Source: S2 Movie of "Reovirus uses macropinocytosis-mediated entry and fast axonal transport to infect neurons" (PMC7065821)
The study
The authors grow primary neurons from rat embryos, add reovirus, a non-enveloped virus that can infect the nervous system, and test how it enters neurons and whether and how it moves inside them.

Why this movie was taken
It is part of the basic description of virus behaviour in axons. Dorsal root ganglion (sensory) neurons were grown in a two-compartment microfluidic device. Cell bodies sit in one compartment, and axons grow through narrow grooves (450 µm long) into the other. Fluorescently labelled virions of strain T3SA+ (green puncta) were applied to the axonal compartment for 45 min at 37°C and washed off before live imaging. No inhibitor is mentioned. Grey is bright field, showing the grooves, each containing multiple axons. The somal compartment lies to the left of the grooves and the axonal compartment to the right. Single confocal optical sections, about 0.26 s apart; the printed clock runs from 0.0 to 25.8 s. Scale bar 10 µm.

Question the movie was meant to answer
Do the virus puncta move within the axons, and if so, in which direction and how steadily?

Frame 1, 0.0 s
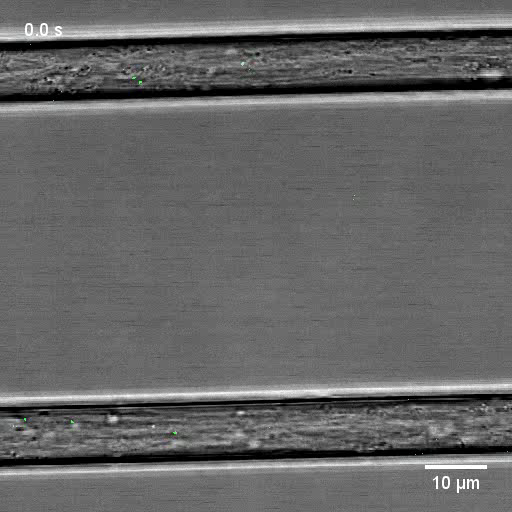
Bundles of sensory axons fill two grooves, with their cell bodies off to the left and their terminals off to the right. Dorsal root ganglion axons are long supply lines: in axons generally, microtubules point their plus ends toward the terminal, so dynein hauls endosomes and other cargo toward the soma (leftward here), while kinesins mostly carry cargo outward. Reovirus has no envelope and is only about 85 nm across, so a virion taken up at the axon would probably travel inside an endocytic vesicle that recruits these motors. The experiment asks whether virions given only to the distal axons do travel, which way, and how steadily.

At this moment a few T3SA+ puncta already lie among the axons: a close pair and a fainter signal farther toward the terminals in the upper groove, and three separate puncta in the lower one. Their presence in the grooves after a 45 min distal exposure fits transport along axons, but virus could also have entered the grooves in the fluid and bound there. A still frame cannot separate moving from stalled virus, or internalized from surface-bound. Each spot could hold one virion or several, and single-pixel specks, which also occur outside the grooves, are probably detector noise.

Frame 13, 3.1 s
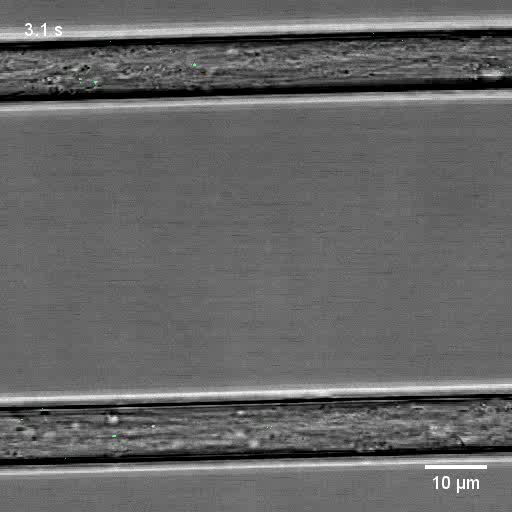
The sensory axons are carrying virus toward their cell bodies, and every punctum that can be followed goes that way. The clearest one in the lower groove covers about 10 µm in 3.1 s (roughly 3 µm/s) with no stop or reversal, passing granules that stay in place. In the upper groove, both members of the close pair advance 7–9 µm. The punctum nearer the terminals covers about 8 µm in stop-and-go fashion: it barely moves for 0.8 s, runs near 4.6 µm/s, then holds for another 0.8 s. In the lower groove, the most somaward punctum also holds for about 0.8 s before running out of the field by 2.3 s, and its neighbour starts somaward but becomes too faint to follow.

The fixed granules rule out stage drift, and diffusion would not give such directed runs. Free or passively surface-bound virus is now an unlikely explanation, and stops by one punctum while its neighbours run already argue against flow. These speeds lie above the mean of about 1.9 µm/s for retrograde endosomes in cultured sensory axons, but inside their range, which reaches 5 µm/s (PMC4674899). Virions are therefore probably inside vesicles pulled by dynein, although neither is labelled. The pauses could reflect motors detaching or obstacles along the microtubule.

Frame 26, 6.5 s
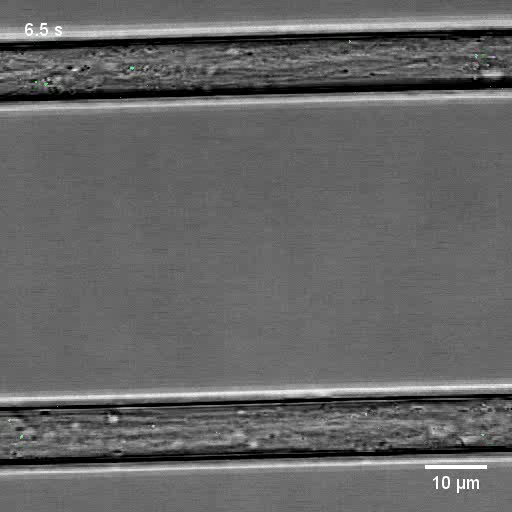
The axons keep hauling T3SA+ toward the somas, and the runs are long. The lower-groove punctum travels another 15 µm or so without reversing, averaging about 4.4 µm/s (faster than before). Its pace varies from roughly 3 to 6 µm/s, so transport is sustained but not constant. In the upper groove, the punctum that started nearer the terminals advances about 10 µm, but stops for most of a second around 5.2–6.0 s before going on. The bright member of the close pair moves about 8 µm, with a fainter spot still just ahead of it.

From about 4.7 s, new virus enters the upper groove's field from the terminal side, and from about 5.5–6 s more appears in the terminal half of the lower groove. All of it heads somaward, as does a dim lower-groove carrier at about 2.6 µm/s, so distal axons are still supplying cargo after wash-off.

Unequal speeds within one groove make bulk flow less likely. Averages above 4 µm/s are near the fast end for retrograde endosomes in sensory axons. Several dyneins sharing one vesicle would help it keep going, but endosome speed is a poor guide to their number (PMC4674899). Brief stops could reflect crowding or microtubule switching.

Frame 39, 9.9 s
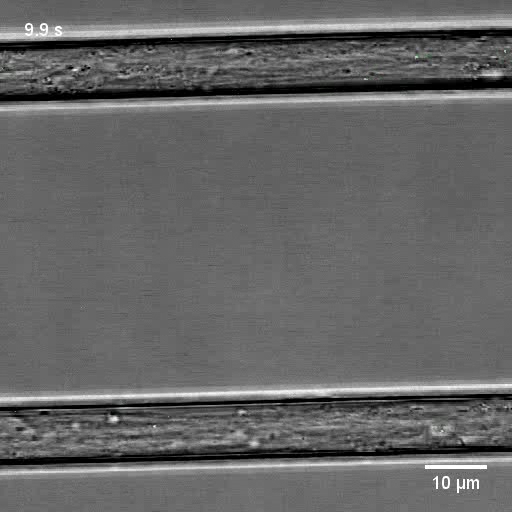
The axons keep moving T3SA+ only toward the somas, but each cargo has its own pace. In the lower groove, a punctum from the terminal side moves at about 1.9 µm/s, covering 6–7 µm. Another, farther somaward in the same groove, starts at a similar pace, speeds up to roughly 4 µm/s around 8 s, then fades by 9.4 s, probably by leaving the thin optical section. In the upper groove, the recently arrived virus advances about 10 µm, near 3 µm/s, and a separate carrier ahead of it comes into view around 8.6 s already running at about 3.8 µm/s.

The fainter partner of the early pair stops advancing for about 1 s (6.8–7.8 s) while it shifts some 2 µm sideways, then goes on somaward. It may be following a bend in its axon or changing track. It and the lower-groove leader then run out of the field on the soma side. The other upper-groove punctum runs on but fades without a clear exit.

Such different speeds argue further against flow and for individually motored carriers, perhaps differing in vesicle type, motor activity or local crowding. Fresh signal near the terminal side from about 9 s suggests that supply continues. No sustained reversal is visible, so there is no sign here of kinesin winning a tug-of-war.

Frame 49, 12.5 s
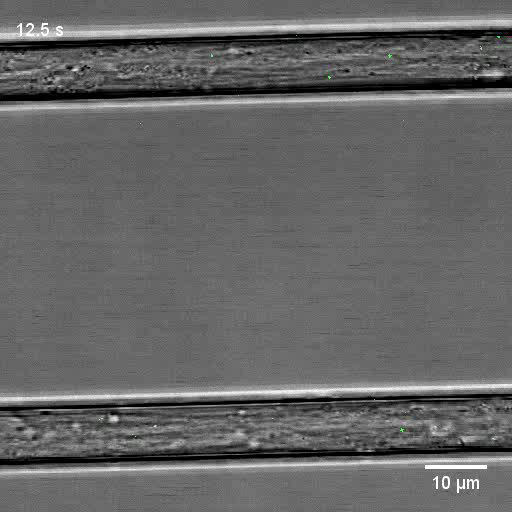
The axons are still hauling T3SA+ toward the cell bodies, and individual carriers now change gear mid-run. The lower-groove carrier, near 1.9 µm/s earlier, creeps past a fixed refractile body at roughly 1.4–1.7 µm/s, then runs at about 3–3.5 µm/s from 11.2 s, once clear of it. In the upper groove, the leading carrier from the terminal side does the reverse, dropping from about 4.3 to 1.7 µm/s, while the one behind it averages near 1.7 µm/s.

Opposite speed changes at about the same time point to local control of each carrier. Crowding by the refractile body could explain the lower one's slow passage, but that carrier was already slow before reaching it, so a switch to another microtubule or a change in motor activity is equally possible.

Two fast carriers run farther somaward. One appears in the upper groove at about 10.4 s without a visible approach, probably by entering the optical section, and covers about 8 µm at 4.5 µm/s. A dim one in the lower groove runs near 4.3 µm/s, passing right by a fixed bright granule without slowing. New signal at the terminal side of the upper groove suggests continuing supply. No followed carrier reverses.

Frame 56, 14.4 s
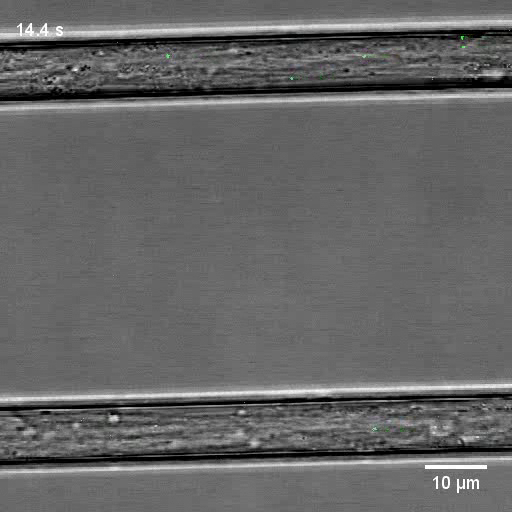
The axons keep carrying T3SA+ somaward on six followed carriers, and one now clearly pauses. The lower-groove carrier runs at about 4 µm/s until 13.1 s, makes almost no headway for about half a second, then resumes in the same direction and is back above 3 µm/s by 14.4 s. During the pause it seems to slip back toward the terminals by roughly 0.6 µm for a single frame. This happens well past the refractile body, so that body cannot explain this stall. Dynein may have briefly let go and re-engaged; the slip could come from a loaded vesicle recoiling or from a short pull by kinesin, which one frame cannot separate.

In the upper groove, the slowed leader recovers to about 3.3 µm/s, the carrier behind it moves near 2.2 µm/s, and the most somaward one covers 7 µm at nearly 4 µm/s. Of two newer carriers near the terminal side, the later arrival (about 3.2 µm/s) catches up with the slower one (about 1.6 µm/s). They are level by 14.4 s but about 1.5 µm apart across the bundle, so they probably use separate tracks or axons. The faint trails behind puncta look like compression residue, not tubular carriers.

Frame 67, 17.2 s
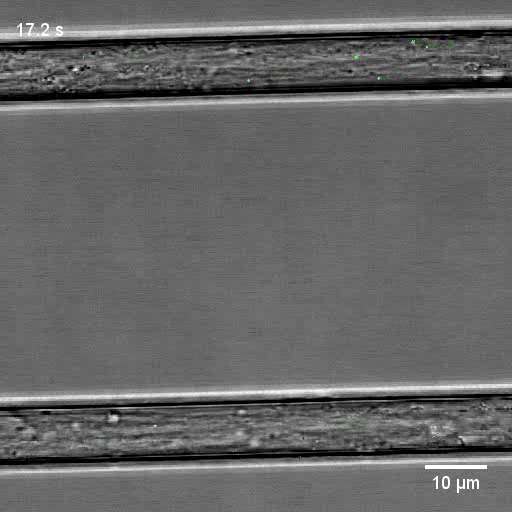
One carrier in the upper groove now stalls while its neighbours keep going. It slows within half a second of the last note, then stays within about half a micrometre from roughly 15 s to 17.2 s, the longest clear pause so far. Within that range it creeps about 0.4 µm back toward the terminals, against surroundings that do not shift. In the same groove, the carrier ahead keeps going at about 2.4 µm/s on average, slowing to 1.6 µm/s around 15 s, and the pair behind averages roughly 2.8 and 2.0 µm/s, no longer abreast. Holding position suggests that the stalled vesicle is still tethered. The slight outward creep fits opposing kinesin or a yielding tether better than idle motors alone, but it is too small to choose. Transport in the bundle is not failing generally.

A newly clear carrier also runs somaward at 3–4 µm/s, then slows sharply after 16.7 s. The most somaward one is dim but covers about 14 µm at some 4.7 µm/s, among the fastest runs here. The lower-groove carrier continues near 3.1 µm/s but fades after 16.2 s, probably by leaving the optical section. Still no sustained reversal is visible.

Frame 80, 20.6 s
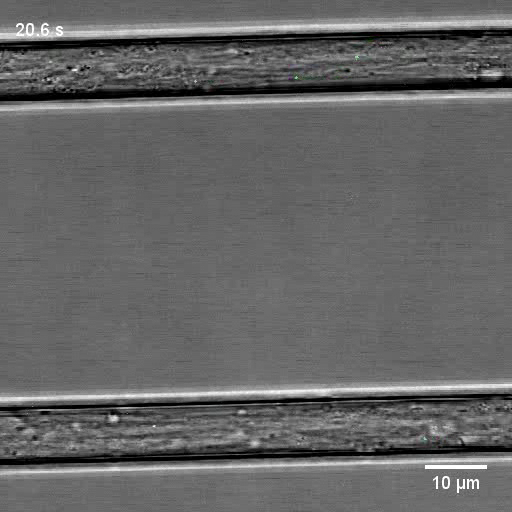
The axons keep carrying T3SA+ somaward even though one carrier remains halted. The stalled upper-groove carrier makes no somaward progress and, after its earlier slight outward creep, holds its place to within about 0.1 µm from 17.5 s, so its pause now exceeds 5 s. A neighbour that was slow at 17.2 s picks up from about 3 to above 4 µm/s and covers 13 µm, while the most somaward one still followed advances 8–9 µm at an uneven 2.5 µm/s average. The leader of the former pair draws level with the stalled carrier, about 3 µm to its side, before fading by 20.1 s; its partner grows dim but keeps going at about 2.1 µm/s. Because neighbours go by, the block is local to that vesicle or its own axon. Its lack of jitter suggests tethering, perhaps by inactive or opposed motors, or docking to another organelle.

In the lower groove, a new carrier moves 5–6 µm at about 3 µm/s alongside refractile material near the terminal side, so such material need not slow transport. No followed carrier makes a sustained reversal.

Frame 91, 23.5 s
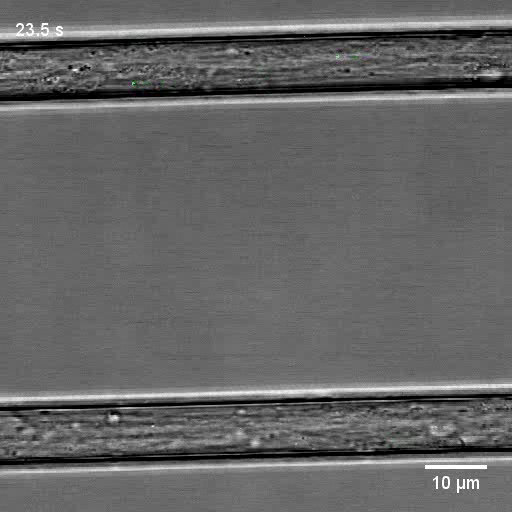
The axon releases its longest-stalled cargo, and the virus resumes travel toward the soma. The upper-groove carrier, halted since about 15 s, is still in place at 21.9 s, by then about 0.7 µm nearer the terminals than where it first stopped. It creeps off around 22.2 s and covers about 3 µm by 23.5 s, building from about 2 to 3 µm/s. The pause of about 7 s was therefore reversible, which argues against permanent capture in that axon. Quickly regaining a normal speed suggests the vesicle kept its dynein, or rapidly re-engaged it, once an obstacle, an opposing motor or a temporary tether gave way. The small outward creep during the stall leaves room for a weak opposing pull, but these causes remain indistinguishable here.

In the same groove, two other carriers travel 9–10 µm each at about 3.2 and 3.5 µm/s. The more somaward one fluctuates more, between about 2.5 and 4.5 µm/s, and neither stops. The lower-groove carrier keeps near 3 µm/s until about 22.2 s, then is lost from view, perhaps by leaving the optical section. Still no followed carrier makes a sustained reversal.

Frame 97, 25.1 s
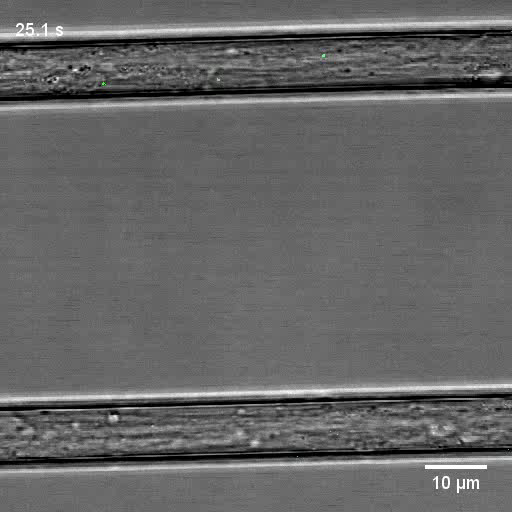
The axons are still moving T3SA+ somaward as the recording nears its end, and the cargo released from the long stall stays in transit without halting again. All three carriers that can be followed in the upper groove advance, but at different paces: the most somaward covers about 5 µm (3.1 µm/s) and the one nearest the terminals only about 2.2 µm (1.4 µm/s). The faint middle one covers about 3.4 µm, running near 2.8 µm/s and then slowing almost to a halt by 25.1 s. None steps back. Their separate speeds in one bundle again fit independently motored vesicles, with differences perhaps set by motor activity, vesicle type or local crowding.

The lower groove shows no carrier that can be followed now, which may mean sparse supply or virus outside the optical section.

Over about 25 s, transport has been directed but not uniform: mostly 1.5–4 µm/s with some faster runs, broken by reversible pauses, with no sustained reversal. This strongly suggests dynein, but without an inhibitor or motor label the movie cannot prove it, nor does it show delivery to the soma.

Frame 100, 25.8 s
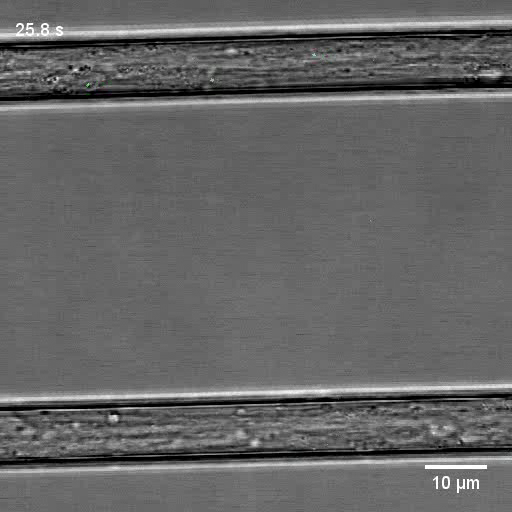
The axons keep T3SA+ moving somaward to the end of the recording, with stop-and-go motion even within this last 0.7 s. In the upper groove, the leading carrier covers about 2.5 µm (3.2 µm/s on average), fast at first and then nearer 2.6 µm/s. The faint middle one barely moves for about half a second, then jumps nearly 1 µm in a single frame interval. The carrier nearest the terminals advances about 1.6 µm, seeming to quicken from roughly 1.3 to 2.5 µm/s. None steps back, and the lower groove still shows no carrier to follow.

Such a brief hold followed by a fast step fits a vesicle that stays attached while its motors stall or meet an obstacle, though small displacements at this frame rate leave the speeds approximate. Overall, the movie shows persistent retrograde transport with variable speeds and reversible pauses. Dynein-driven vesicles remain the likeliest explanation, but neither the motor nor the compartment is identified, and arrival and infection at the soma lie outside this view.

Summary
Sensory axons return material from their terminals to distant cell bodies. In axons generally, dynein does this by pulling vesicles along microtubules. Here, axons exposed to T3SA+ only at their distal side carry virus somaward throughout the recording. The puncta seen at 0.0 s have left or faded by 9.9 s, while new ones enter from the terminal side from about 4.7 s, so supply outlasts the wash. Most carriers average 1.5–4 µm/s; a few runs average 4.4–4.7 µm/s.

Each carrier sets its own pace. One upper-groove punctum goes stop-and-go within the first 3.1 s. One in the lower groove speeds up from 11.2 s, then pauses for half a second after 13.1 s, with a single-frame slip back of about 0.6 µm. One in the upper groove halts from about 15 to 22 s while neighbours pass, then resumes in the same direction. Three upper-groove carriers are still advancing at 25.1–25.8 s. Individually motored vesicles, probably pulled by dynein, explain this best, but neither the motor nor the compartment is labelled.

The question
The puncta do move along the axons, and every one that could be followed went toward the cell bodies, with no sustained reversal. The movie answers direction clearly: displacement is plain by 3.1 s and continues through 25.8 s, against granules that stay fixed. Steadiness is also answered, within limits: runs are long and persistent but vary in speed and include reversible pauses (for example 13.1 s; about 15–22 s), and backward movement stays below about 1 µm and occurs only during pauses. Tracks are cut short when puncta fade. Independent speeds make flow unlikely, but location inside axons is inferred, not resolved. Motor identity and arrival at the soma are not answered.

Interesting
1. A carrier stalled for about 7 s, crept some 0.7 µm toward the terminals meanwhile, then regained 2–3 µm/s somaward. Its motors may stay attached while blocked, tethered or opposed by kinesin. The stall is certain and the creep is small but measurable against unmoving surroundings; the cause is not known. Imaging virus with labelled microtubules, mitochondria and lysosomes, with and without kinesin inhibition, could separate these.

2. Some runs averaged above 4 µm/s, near the top of the 0.25–5 µm/s range (mean about 1.9) for lectin-labelled retrograde endosomes in cultured sensory axons (PMC4674899). In that work speed did not report dynein number, so virus may instead enter an especially fast carrier class. I am fairly confident of the averages, less of brief peaks. Compare virus with labelled neurotrophin or other endosomal cargo in the same axons, and titrate dynein inhibition.

3. I saw no outbound runs and no punctum clearly stationary throughout. Virus reaching the grooves may therefore be sorted mostly into retrograde carriers, but not exclusively: in the companion S5 recording of the same kind of axons, one virus punctum travels about 9 µm outward and others barely move. Confidence is moderate: few tracks, one optical section. Longer volumetric imaging, a surface-virus quench and virus applied to the soma would test this.

